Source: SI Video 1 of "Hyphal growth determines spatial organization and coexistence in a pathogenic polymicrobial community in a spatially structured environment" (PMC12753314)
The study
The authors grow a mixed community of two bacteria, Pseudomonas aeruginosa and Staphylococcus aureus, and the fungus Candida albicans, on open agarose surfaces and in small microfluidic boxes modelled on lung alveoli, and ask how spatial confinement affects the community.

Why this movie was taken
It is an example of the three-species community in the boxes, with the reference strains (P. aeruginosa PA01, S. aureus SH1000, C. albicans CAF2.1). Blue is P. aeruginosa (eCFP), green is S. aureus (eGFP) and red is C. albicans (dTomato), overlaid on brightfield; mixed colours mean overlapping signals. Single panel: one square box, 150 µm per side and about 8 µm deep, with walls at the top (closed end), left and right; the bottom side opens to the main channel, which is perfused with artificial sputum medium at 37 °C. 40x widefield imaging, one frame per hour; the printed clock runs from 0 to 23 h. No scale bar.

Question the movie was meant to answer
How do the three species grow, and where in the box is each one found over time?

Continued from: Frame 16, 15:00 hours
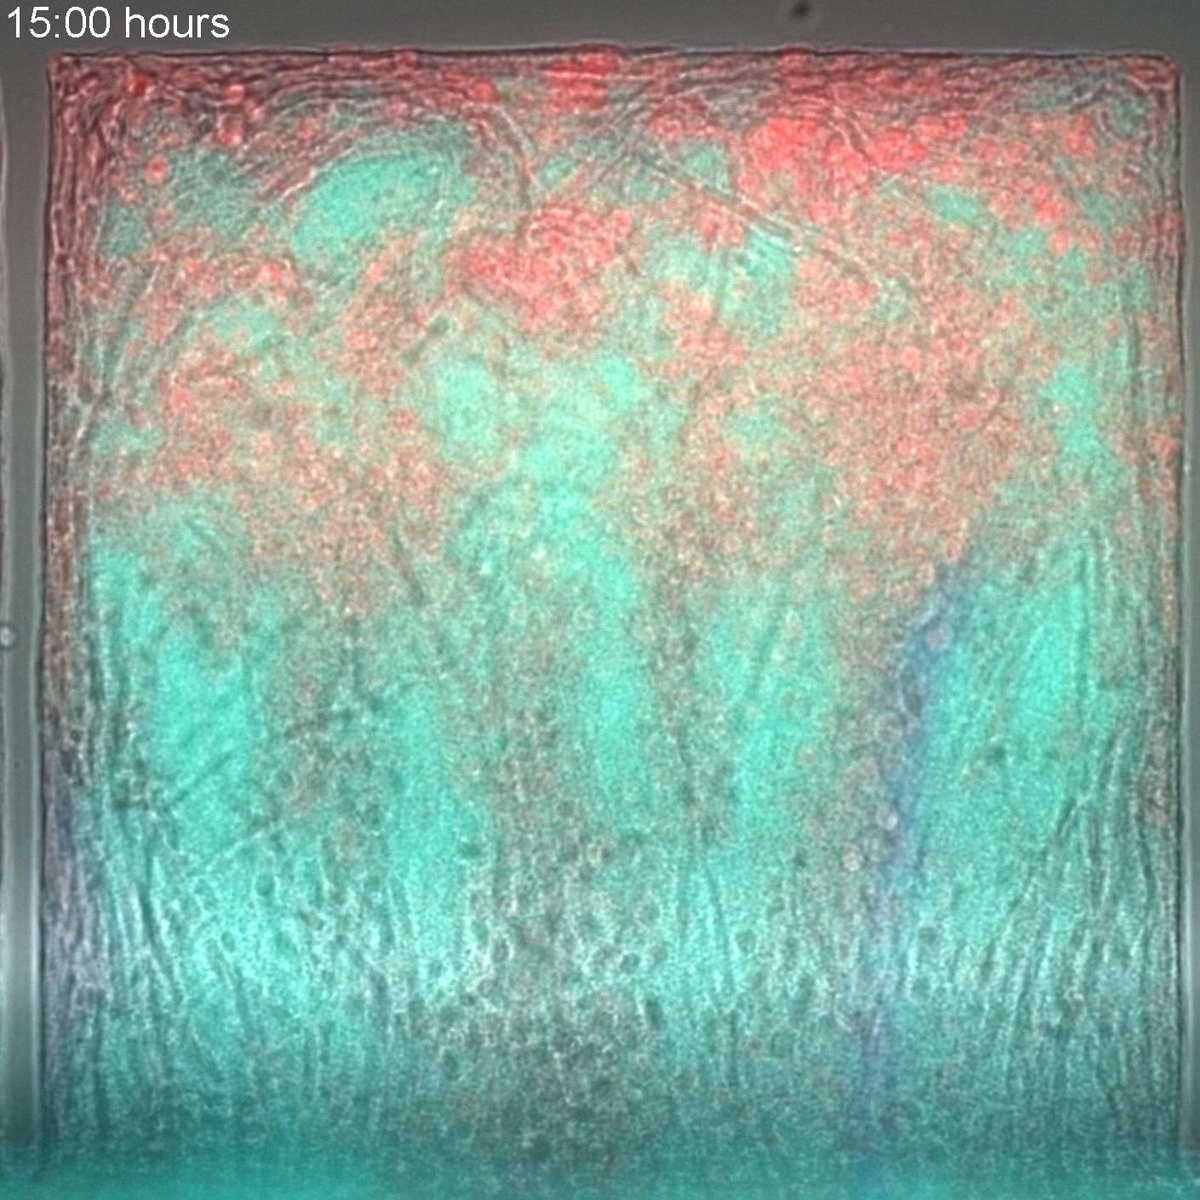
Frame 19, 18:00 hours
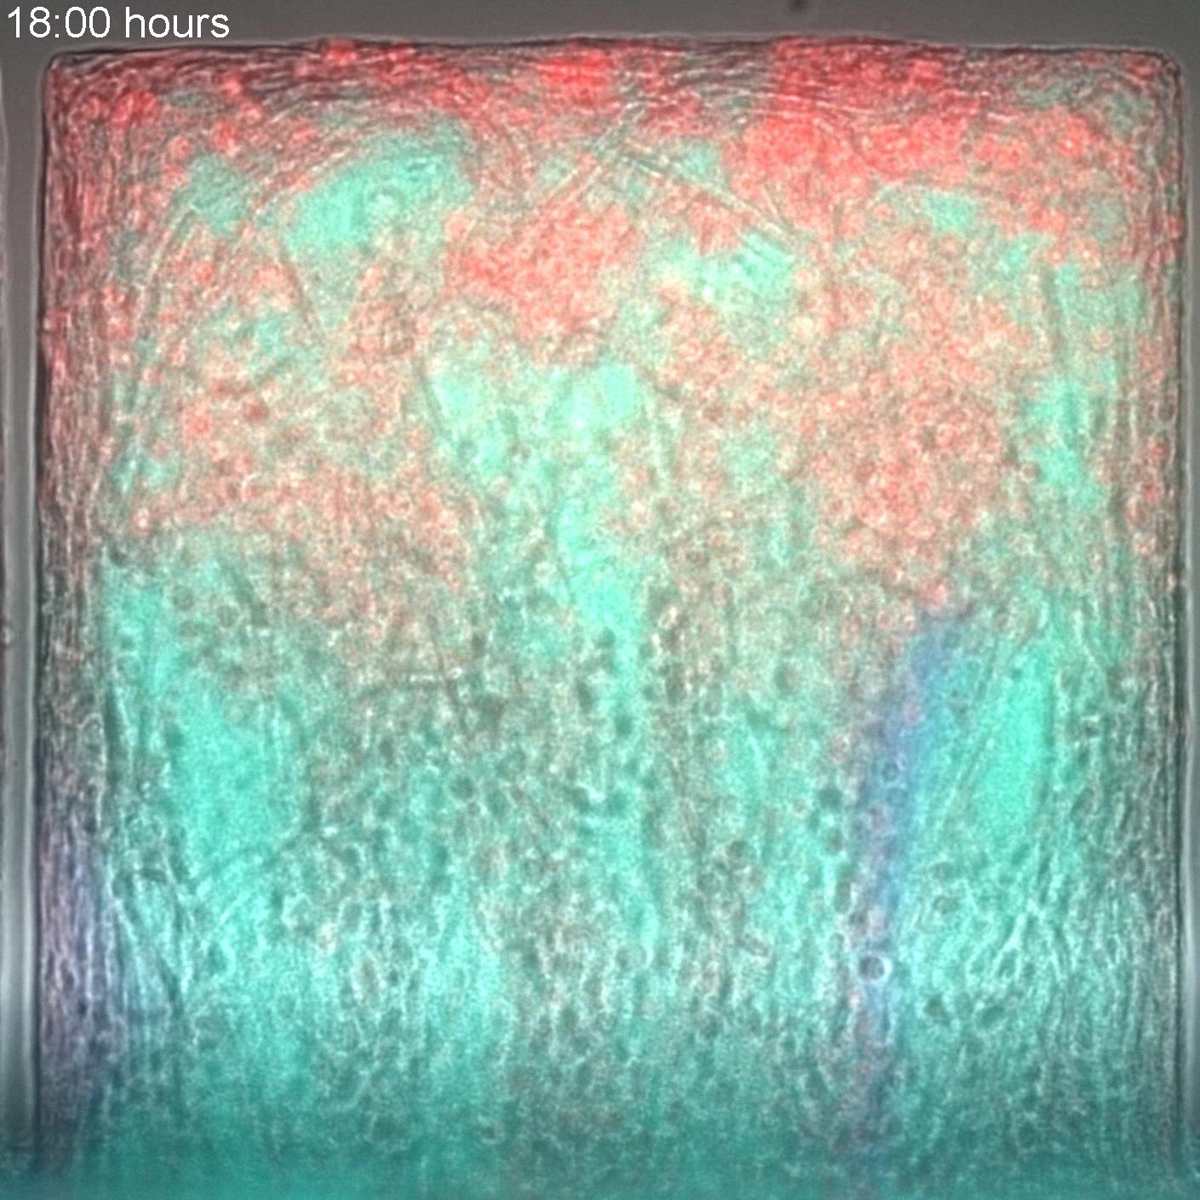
*Candida* yeast-like cells now stand out across much of the outer half, breaking up the *S. aureus* lanes. Between 15 and 18 h, round, weakly dTomato-positive cells become visible from near the exit to mid-depth; one bacterial lane is largely lost, and its central neighbours narrow or fade. All the biomass there moves outward, by about 16 µm two-thirds of the way to the opening, so yeast are not invading from the exit. They probably bud in place and arrive from deeper, while outflow removes bacteria that are not replaced; a focus change may also make them easier to see. Hyphae along a side wall also thicken into a wider bundle.

*P. aeruginosa* gains ground slowly: the wall strip widens, while the inner strip brightens but stays about 8–10 µm wide. The inner strip's inner end slips about 5–6 µm outward, in step with surrounding biomass, so this lineage is being carried rather than holding its place, although it must also grow to stay bright while it is stretched. *S. aureus* remains dense beside it, giving no sign of contact killing, though diffusible toxins could still slow growth. Near the closed end, the ringed island and yeast clusters move only about 1 µm.

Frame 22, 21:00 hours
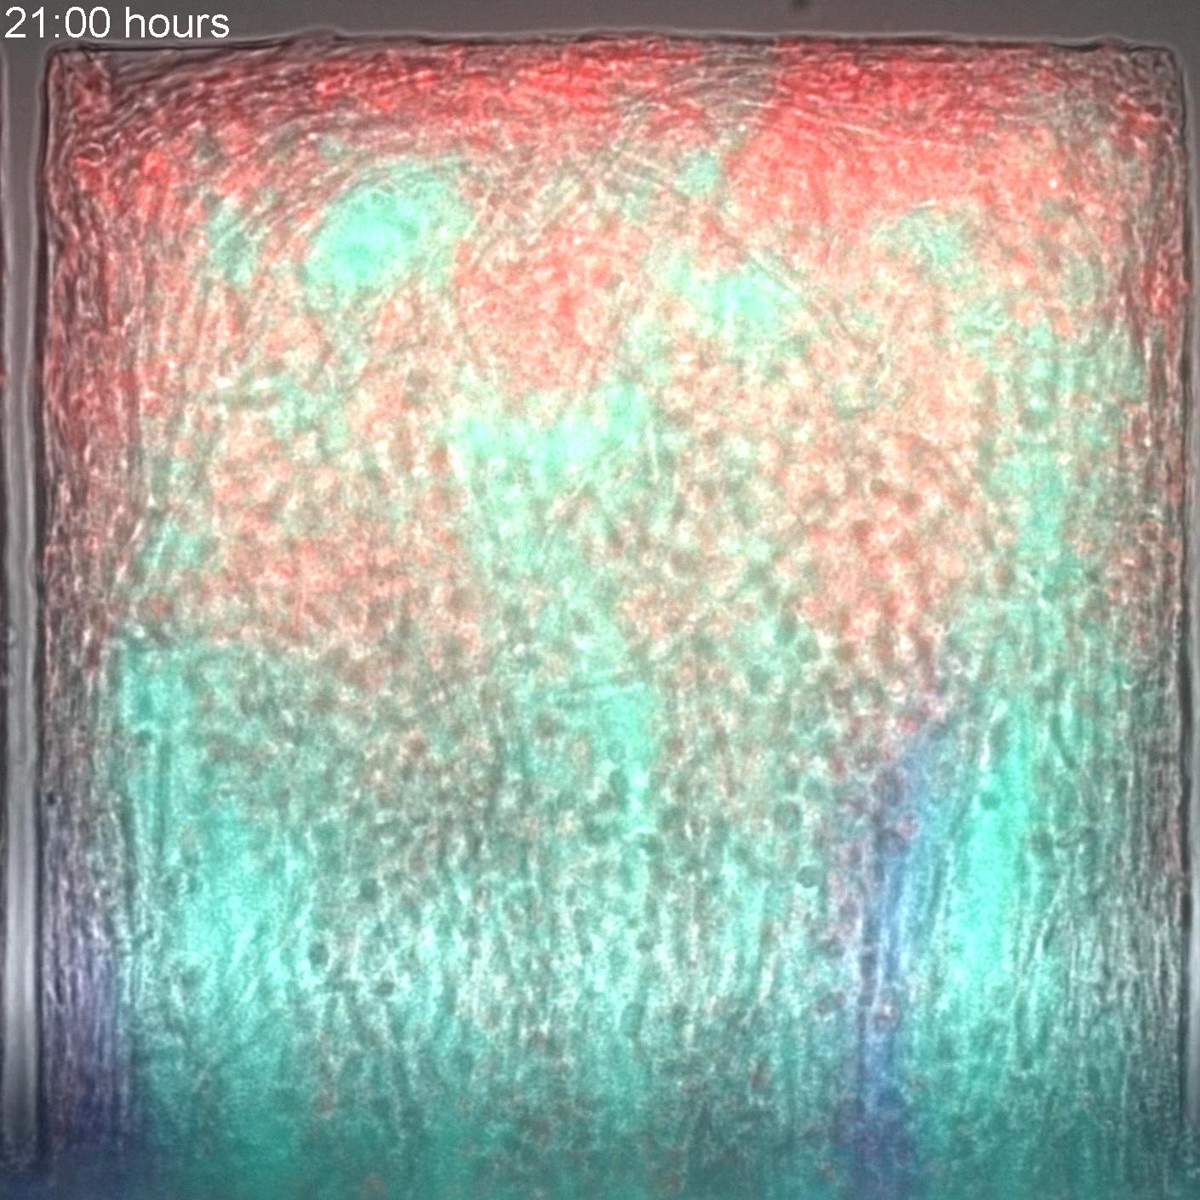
The deep half, almost stationary until about 17 h, now pushes the whole sorted pattern toward the opening. Displacement increases toward the exit: in 3 h the ringed *S. aureus* island near the closed end shifts about 4 µm, the *Candida*–bacteria boundaries at mid-depth roughly 13 µm, and biomass near the exit over 20 µm. That gradient fits growth throughout the column, equivalent to doubling in roughly 11 h, with *C. albicans* probably supplying much of the deep push: its dTomato-rich layer thickens along the closed end, and hyphal bundles widen along the side walls.

The inner *P. aeruginosa* strip widens from about 8 to 12 µm in its outer part and brightens, and the wall strip brightens nearest the exit. But the inner strip's inner end has itself been carried another 7–12 µm outward and grows dimmer. The lineage is losing ground to outflow at its source end and could eventually wash out. The adjacent *S. aureus* lane stays bright as it too moves outward, whereas lanes on the other side shorten as yeast-like cells follow them. Altered focus makes counting yeast unreliable.

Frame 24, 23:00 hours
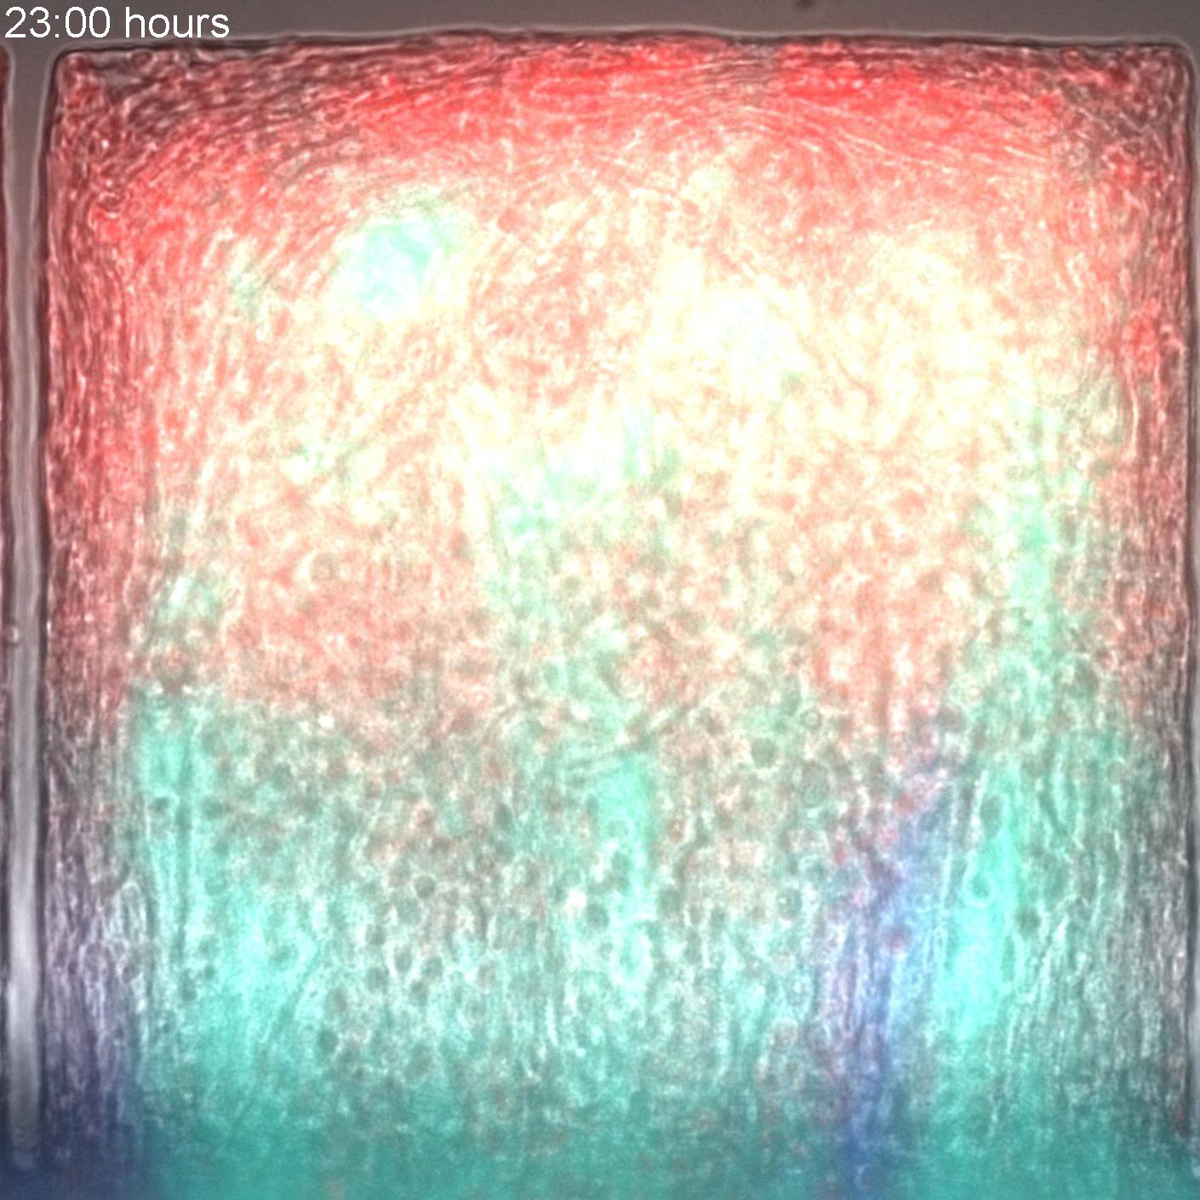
*Candida* now dominates the deep half and keeps pushing the sorted community outward. In 2 h the ringed *S. aureus* island moves about 4 µm, the mid-depth boundaries and inner end of the central *P. aeruginosa* strip about 7–8 µm, and biomass near the exit about 12 µm. For mainly one-way outflow, that suggests doubling over roughly 15–20 h across most of the column, far slower than early growth, probably because crowding and diffusion limit supply. The steepest gradient lies in the *Candida* layer against the closed end: its outer edge, less than 20 µm from the wall, already moves almost 4 µm.

Hyphae arch along the closed end as a near-continuous band, and dTomato extends farther along the side walls. Smaller *S. aureus* islands blend into dTomato. Fungus may overlap them within the depth, but near-saturated overlay means this does not prove bacterial loss.

*P. aeruginosa*'s earlier broadening does not clearly continue: its strips keep their width, and yeast-like cells and hyphae interrupt them, supporting slow displacement. At the end all three coexist: *Candida* deep and along walls, *S. aureus* in islands and outer lanes, *P. aeruginosa* in narrow outer strips. Washout may matter as much as antagonism.

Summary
Three microbes fill a dead-end box with one exit, so growth first packs it and then becomes outflow. At 0 h, about fifteen *C. albicans* yeasts and hundreds of bacteria are scattered. By 3 h the fungus extends hyphae at roughly 20 µm/h into a loose network, while probable *S. aureus* forms tetrads and clusters. By 6 h bacteria pack most of the box, and hyphae reach the closed-end corners ahead of them. The last side gaps close by about 8 h.

*Candida* then returns to round and ovoid forms as well as hyphae, dominates the deep half from 9–12 h, and holds a fainter central lane toward the exit. Outflow, about 4–8 µm/h in the outer half at 12–15 h while the deep half stays still, draws *S. aureus* islands into lanes. Narrow eCFP-rich strips, probably *P. aeruginosa*, appear from 10 h. From 15–18 h, yeast-like cells break up the outer lanes. By 18–23 h the deep half moves too and the sorted pattern slides outward. Position matters because deep lineages supply the column, whereas those near the exit must divide fast enough to offset export.

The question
The movie answers this partly. *C. albicans* is scattered at 0 h, forms a hyphal network by 3 h, and holds the closed end and side walls at 12–23 h, with a faint central lane in the outer half from about 9 h and conspicuous yeast-like cells there from 15 h. *S. aureus* expands early and fills most of the box by 6 h, then persists as deep islands and outer lanes (12, 18 and 23 h). *P. aeruginosa* is evident only late, as one inner strip (from 10–12 h) and one side-wall strip (from 13 h) in the outer half.

Fungal placement is clear, bacterial placement less so. Rods are not resolved in the packed community, and resolved cocci carry both eGFP and eCFP-channel signal, so only eGFP-poor, eCFP-rich regions can be assigned to *P. aeruginosa*. The deep overlay nearly saturates at 23 h. This is one box, so it shows neither typical outcomes nor the effect of confinement.

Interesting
1. The community probably deforms its box. The closed-end wall is straight at 0 h but bows outward by about 1 µm, and the box widens gradually by about 2.5% from 9 h; one side wall closes in on a fixed mark outside it, which argues against drift or focus alone. In the study's companion movies, a bacteria-only box stays within about 0.4% of its width, whereas a *P. aeruginosa*–*Candida* box widens by about 2%. Growth pressure from *Candida* is therefore the likely cause. Fairly sure of the deformation, moderately of the cause. Test: calibrate wall elasticity and use *Candida*-only boxes. A rising ceiling would make outflow underestimate growth.

2. *Candida* regains yeast-like growth at 37 °C after near-complete filamentation. Rounded cells also appear in the companion boxes with either bacterium alone, so neither species alone seems essential; crowding signals or low oxygen remain candidates. Fairly sure of the shape change, unsure of the cause. Test: a hyphal-gene reporter such as *HWP1*, farnesol-deficient strains, and *Candida*-only boxes.

3. *P. aeruginosa* remains in narrow lanes beside bright *S. aureus*, without visible clearance. In the companion bacteria-only box, its regions touching the closed end instead spread outward as broad lanes, so founder position may be decisive where crowding suppresses swimming. Moderately sure, but eCFP is weak and oxygen-dependent, and each is a single box. Test: flagellar and HQNO mutants, two-colour *P. aeruginosa* founders, and an oxygen sensor.

